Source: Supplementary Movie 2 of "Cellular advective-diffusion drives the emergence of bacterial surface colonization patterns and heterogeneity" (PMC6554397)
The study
The authors grow the bacterium Caulobacter crescentus on the surface of microfluidic channels under controlled fluid flow and use fluorescence microscopy to study how flow and swimming motility bear on surface colonization. When an attached stalked mother cell divides, its swarmer daughter can attach to the surface or be carried into the fluid.

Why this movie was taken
It is the weak-flow timelapse (mean velocity 2.5 mm/s) of a pair; the other was taken at 27 mm/s. The cells appear to be wild-type CB15 constitutively expressing a fluorescent protein (Venus or mKate; which one is not stated). Single panel, grayscale, epifluorescence with a 40x objective; contrast appears inverted, so cells are dark on a light background. Images were taken every 5 min for 24 h. The first usable frame is stamped 08:00:00, probably h:min:s; what the clock's zero refers to is not stated. No clock is readable in the last frame. Scale bar 10 µm. Flow direction is not marked.

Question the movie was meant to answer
How does the distribution of cells on the channel surface change over time at this flow speed?

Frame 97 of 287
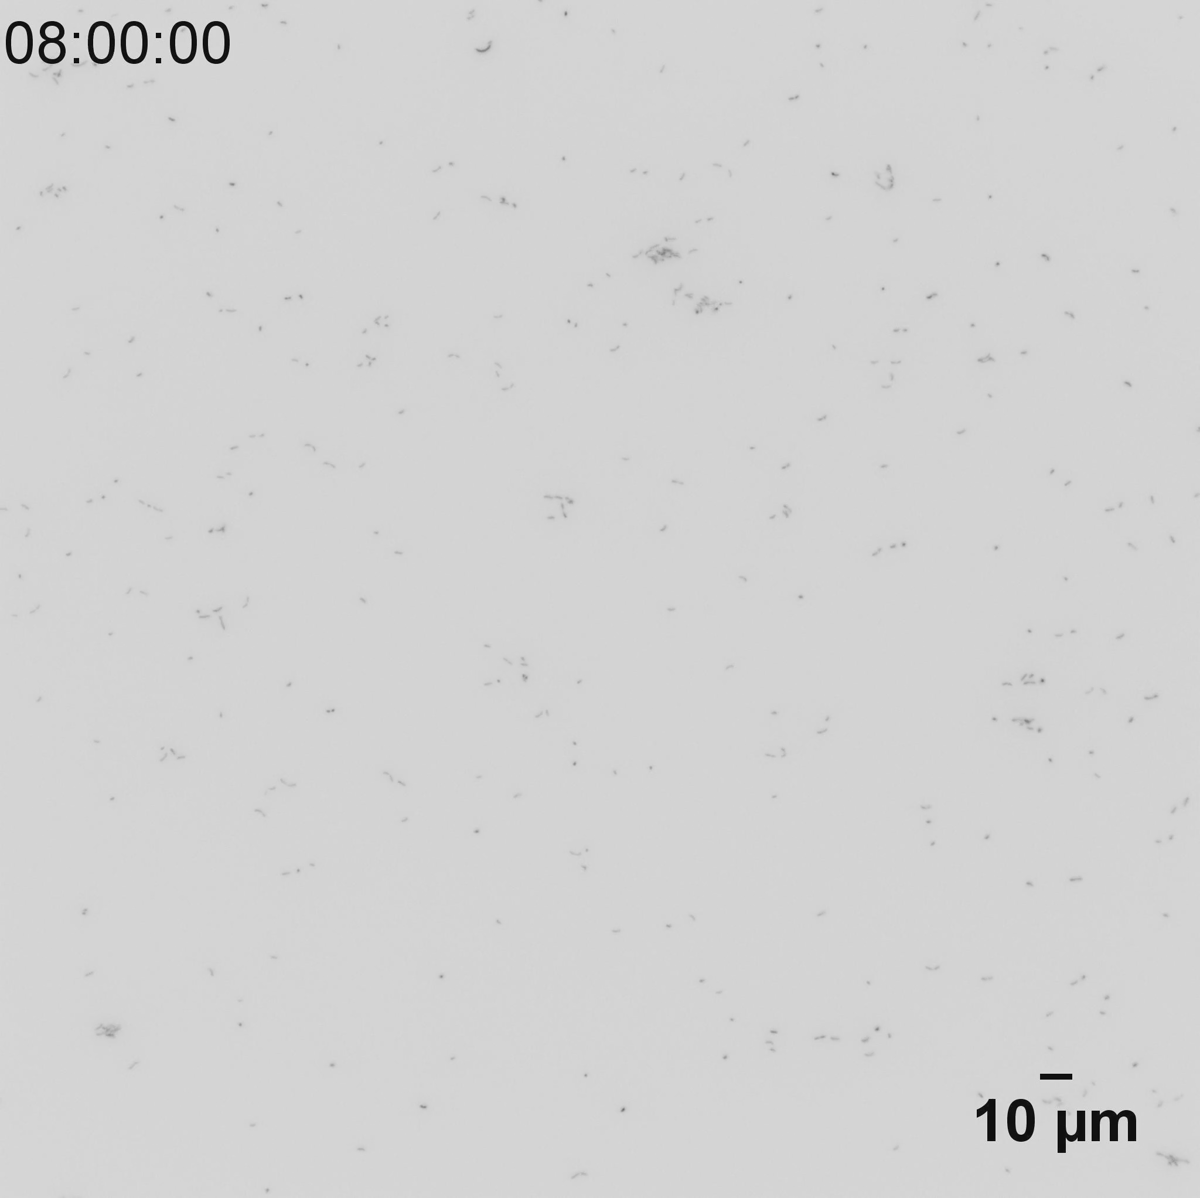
Caulobacter crescentus colonizes a surface through an asymmetric life cycle. From other work, a stalked mother grips the glass with holdfast, a polysaccharide adhesive at the stalk tip, and stays put through repeated divisions. Each division makes a swarmer with a flagellum and pili at its free pole. Under flow in a microfluidic channel, some swarmers touch down with their pili and stay, while others wash out at separation [PMC6581867], so the contest between flow and swimming should help decide where daughters settle. This movie probes that choice under weak flow, using a constitutive fluorescent protein that reports where cells are, not their stage.

The population has already grown about ninefold, from roughly 40 cells when the clock starts to nearly 400 at 8 h. Most cells now sit alone or in loose groups of two to six, with wide bare glass between them. Since founders were so few, most scattered singles must have settled after the start. The densest cluster and the tail of cells beside it grew in place from a few founders, which makes retained daughters the likeliest source, although arrivals could have joined. About two thirds of the clearly elongated cells lie within 30 degrees of one axis, probably the flow axis; the dot-like cells are probably tilted or end-on.

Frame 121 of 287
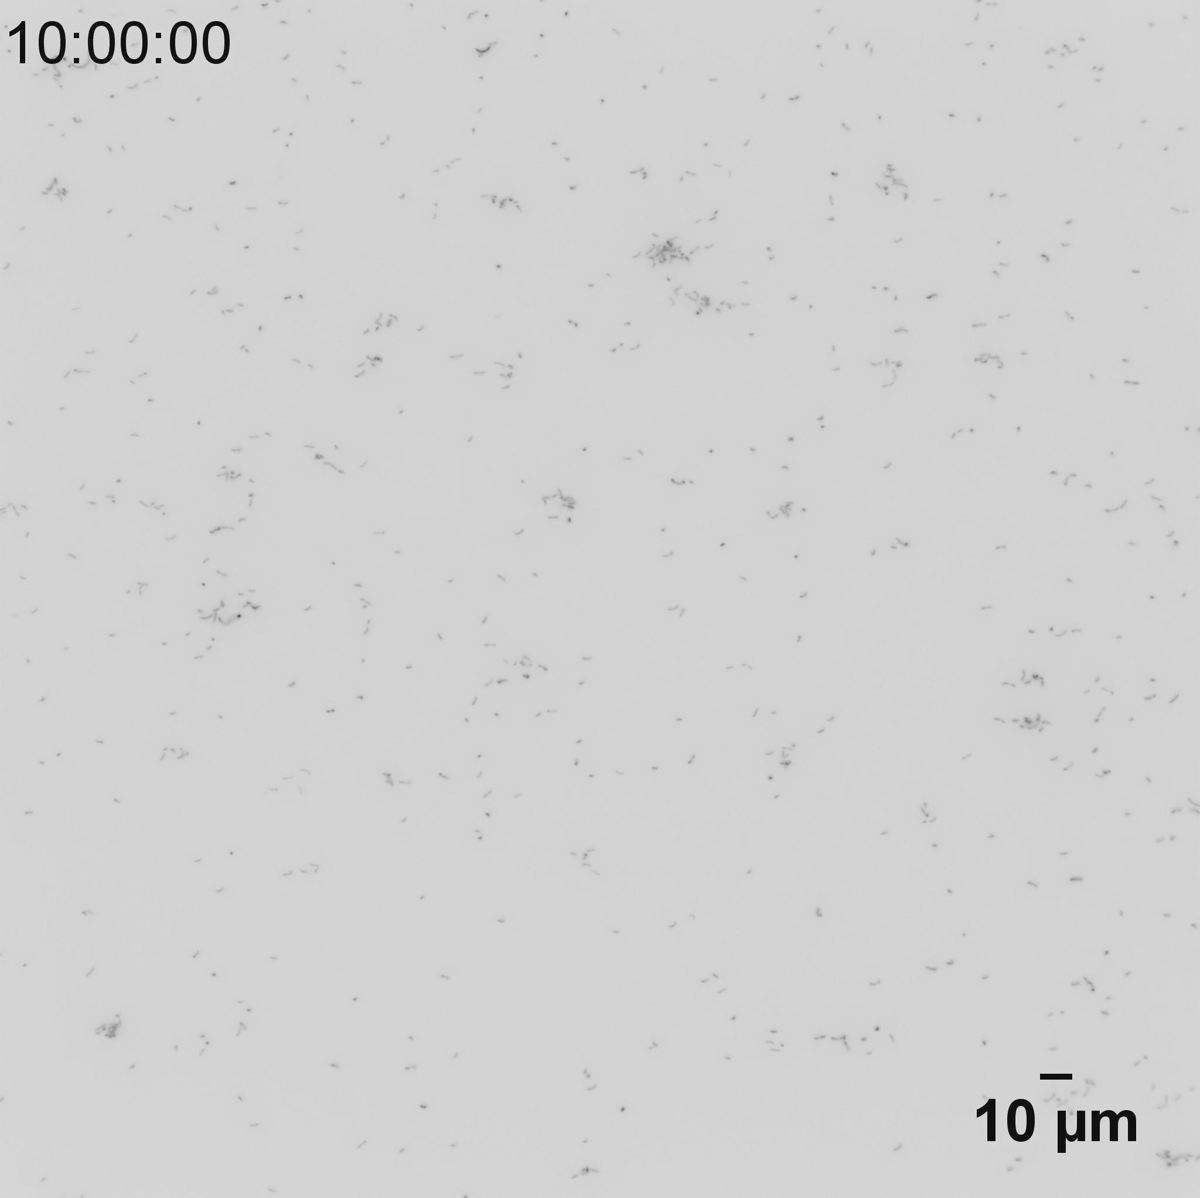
The population is growing by two routes at once: clusters are filling in, and new cells are settling on bare glass. Cell number rises about 1.8-fold over these two hours, without a sudden wave of arrivals. The larger clusters keep their positions but become denser, as expected if holdfast-anchored mothers keep dividing and some daughters attach beside them. The loose group near the center, for example, goes from a handful of rods to a compact cluster.

Meanwhile, about one cell in seven now lies more than 10 µm from any cell seen at 8 h, so some scattered cells must be arrivals from the fluid, either local swarmers or cells shed upstream. About three quarters of the isolated cells remain alone, and many of them are not arrested: they lengthen, pinch into two, and are a single short cell again at the next image, five minutes apart. Their cycle is roughly one to two hours; mothers in rich medium at 31 °C take about 73 minutes in other work [PMC4894450]. These daughters therefore leave their mothers promptly, while a few isolated cells show no clear cycle. At this weak flow, local retention and dispersal operate together, keeping the surface patchy while its gaps begin to fill.

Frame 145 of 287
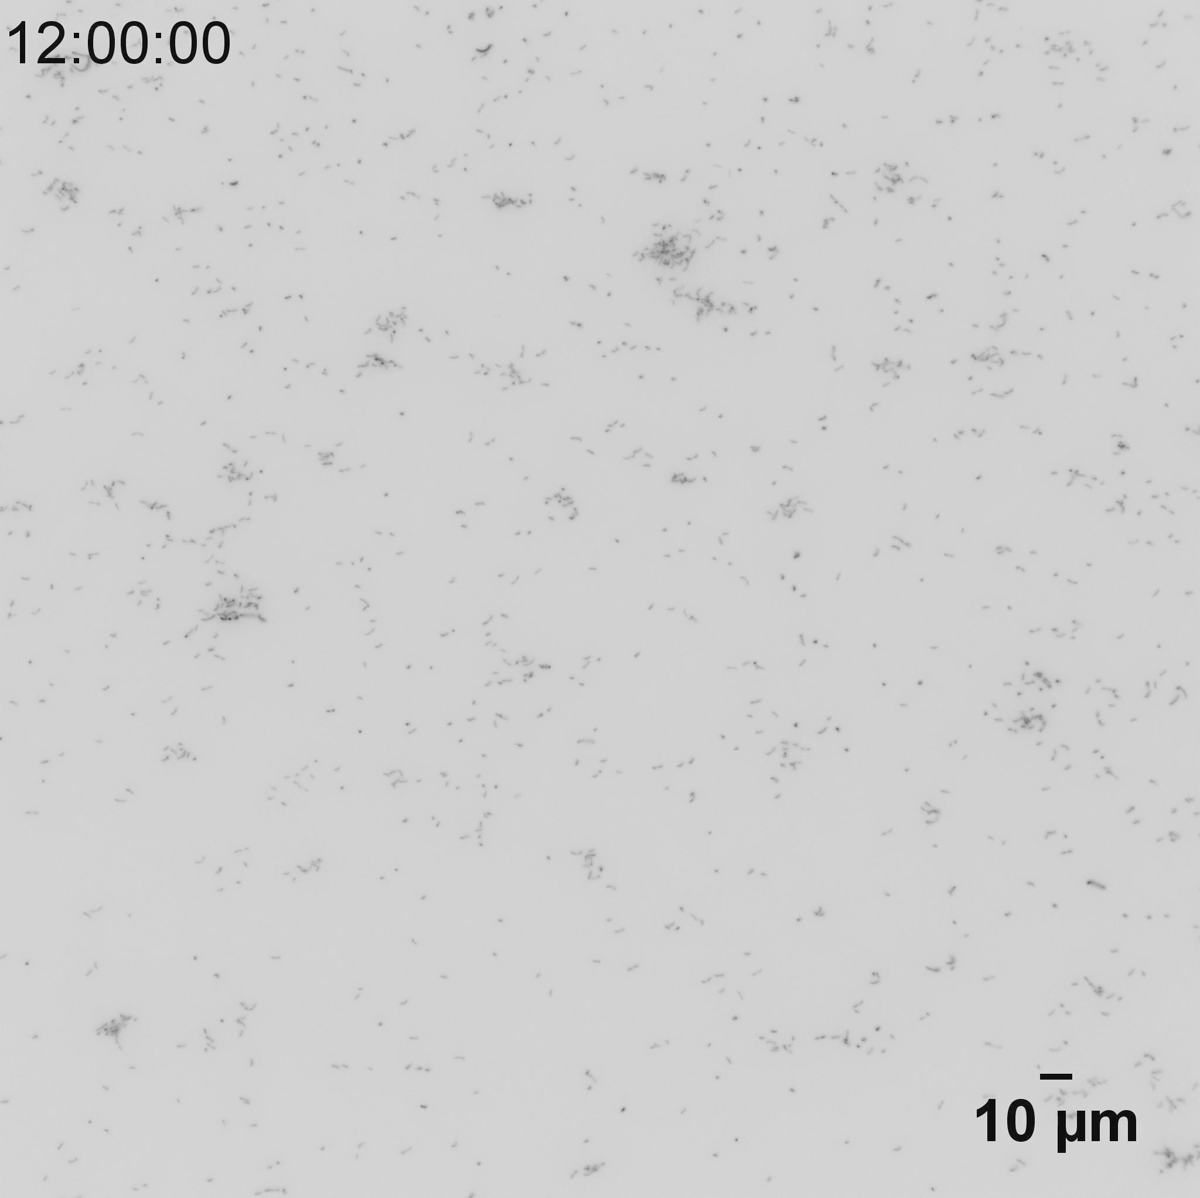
Dispersed settlement now adds much of the new growth. Single cells and pairs multiply across glass that was bare two hours ago, especially in the upper half of the field, while the lower part stays sparser. They accumulate steadily over the interval, as expected if unsynchronized mothers keep releasing swarmers, some of which come down and attach; cells carried in from upstream could add to them.

Clusters differ in how many daughters they keep. The group left of center has packed into a dense patch of rods lying along the common axis, and the largest cluster has thickened, yet the compact group near the center has barely grown. Its cells may be losing most of their daughters, or dividing slowly. Weak flow probably leaves swarmers enough freedom to swim away from their mothers before holdfast fixes them, so the gaps fill while the old clusters persist. Individual swarmers cannot be traced to their mothers here, so that remains inference.

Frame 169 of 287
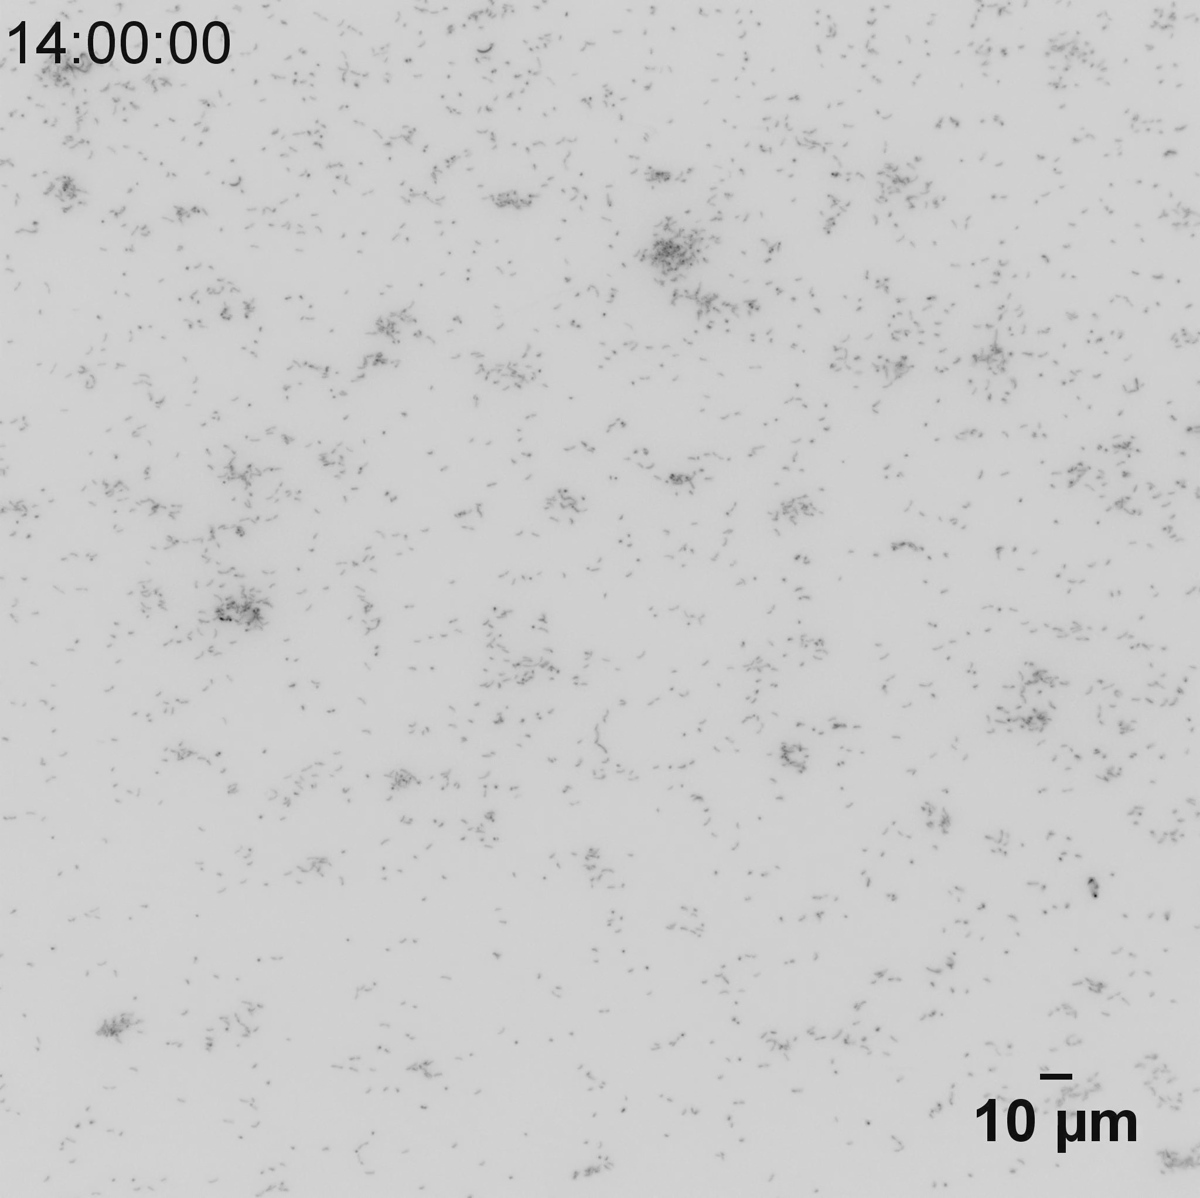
Colonization is feeding on itself: every settled cell can become a stalked mother that sheds more swarmers, so attachment across open glass keeps rising. Cell number rises about 1.9-fold in these two hours, and by nearly the same factor in the upper and lower parts of the field. The lower part stays at about half the density of the upper, so it has fewer mothers rather than slower growth. New cells also appear close to existing ones more often than chance placement would give, which fits many swarmers settling near their source, though import from upstream could contribute.

Established clusters grow more slowly than the population. The largest has a denser core and a looser fringe of cells, suggesting that some daughters attach a few cell lengths from their mothers. The compact group near the center and the small cluster at lower left each gain about 1.4- to 1.5-fold in signal, so they probably keep only part of their daughters, or divide slowly. In the patch left of center, the parallel rods have given way to a rounder, less ordered mass; crowding probably tilts cells away from the flow axis.

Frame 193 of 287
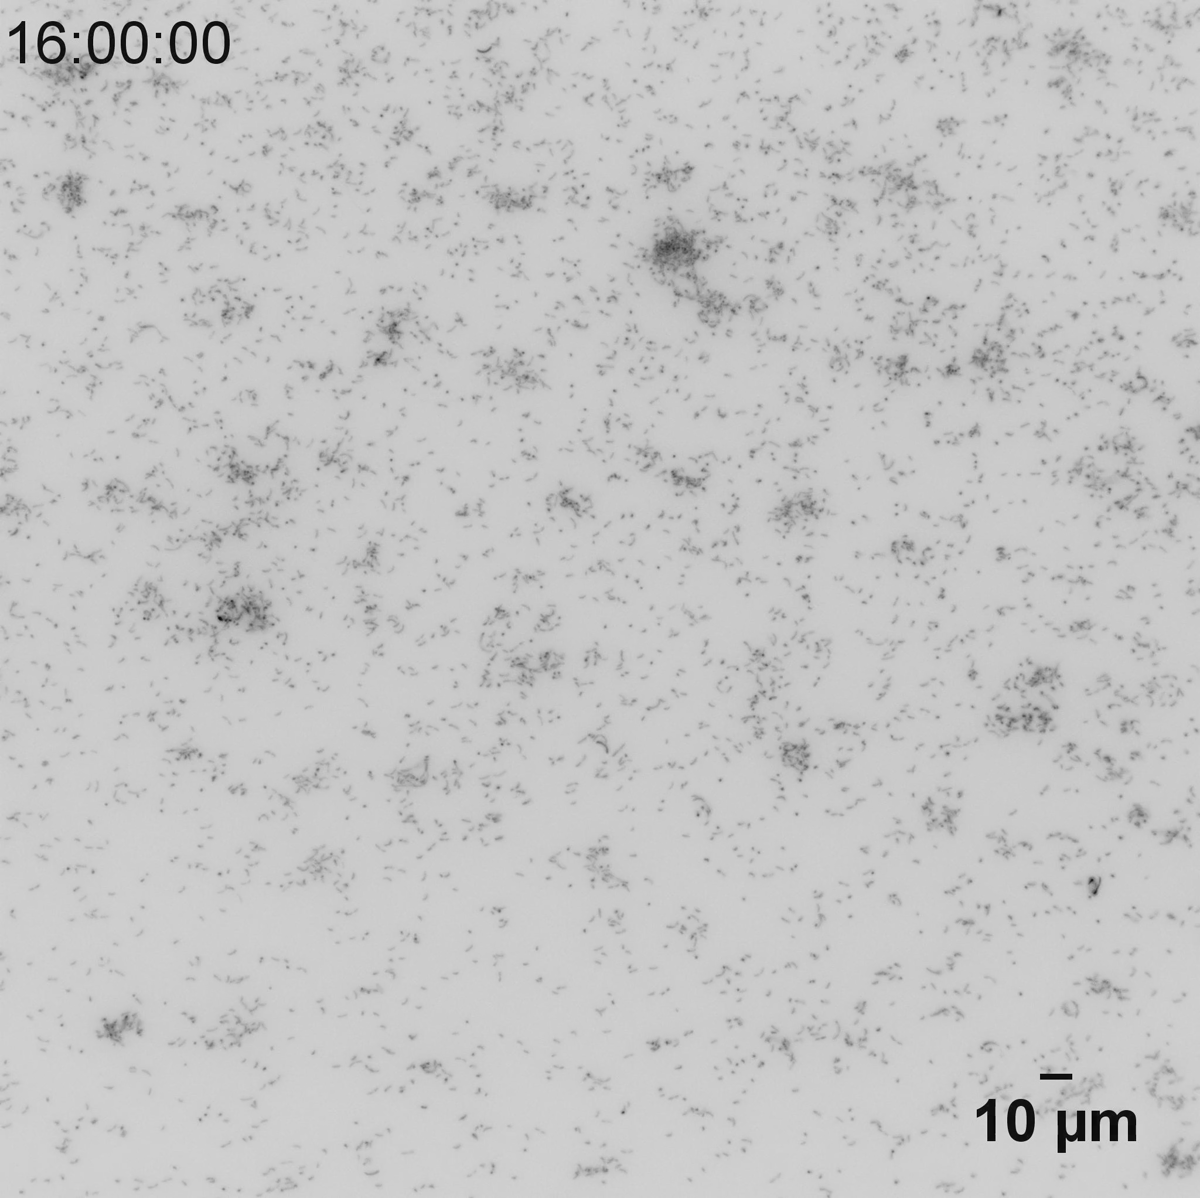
Dispersing daughters are now evening out the colony: scattered cells have increased so much, again roughly doubling by eye, that many old clusters are starting to blur into a continuous sparse layer. Cells accumulate steadily throughout, as expected from many unsynchronized mothers. At upper right, new cells settle between two neighboring clusters and nearly bridge them, and a short arc of cells nearby becomes a rounder clump, probably through daughters attaching beside it.

Clusters persist because some daughters still stay. The largest gains a denser core more than a wider footprint, so its cells are probably crowding or stacking, since widefield fluorescence sums overlapping cells. The tail of cells beside it thickens too.

The lower part fills in but still lags. If swarmers mixed freely across these few hundred micrometers, that difference should fade, so many probably settle fairly near their source; uneven supply from upstream could also maintain it.

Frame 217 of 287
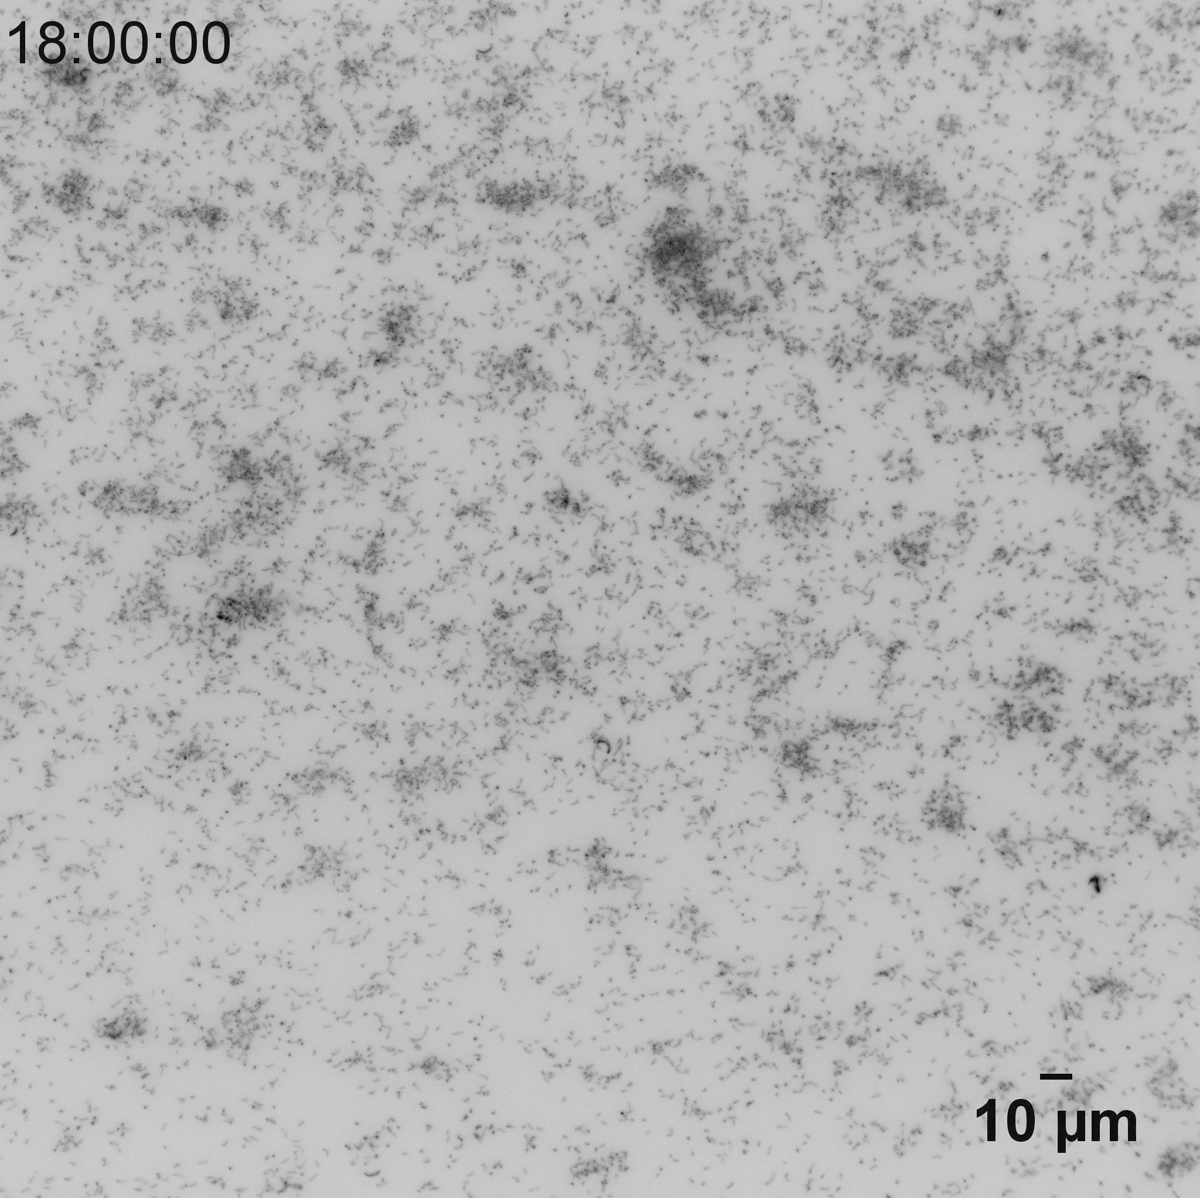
Surface growth is still multiplying rather than saturating: total signal again rises about twofold, and scattered settlers now link old clusters into a patchy network. A doubling in about two hours is slower than the division cycle of isolated mothers seen earlier, roughly 1.5 hours. The delay while swarmers become stalked cells explains part of that difference, and some net loss of daughters to the flow probably explains the rest. Most daughters must still settle in this field or be replaced by arrivals from upstream.

The largest cluster and its tail have fused into one dense crescent, while the neighboring clusters at upper right join through a band of cells. Local retention and dispersed settlement probably both close these gaps.

The compact group near the center is now clearly expanding, with its signal up about 1.9-fold and a dense core forming, so its slow early growth was temporary. Its mothers now probably keep more daughters, or newcomers are joining them. The lower region multiplies at the same rate as the rest but remains sparser, so dispersal or supply is still not evening out the whole field.

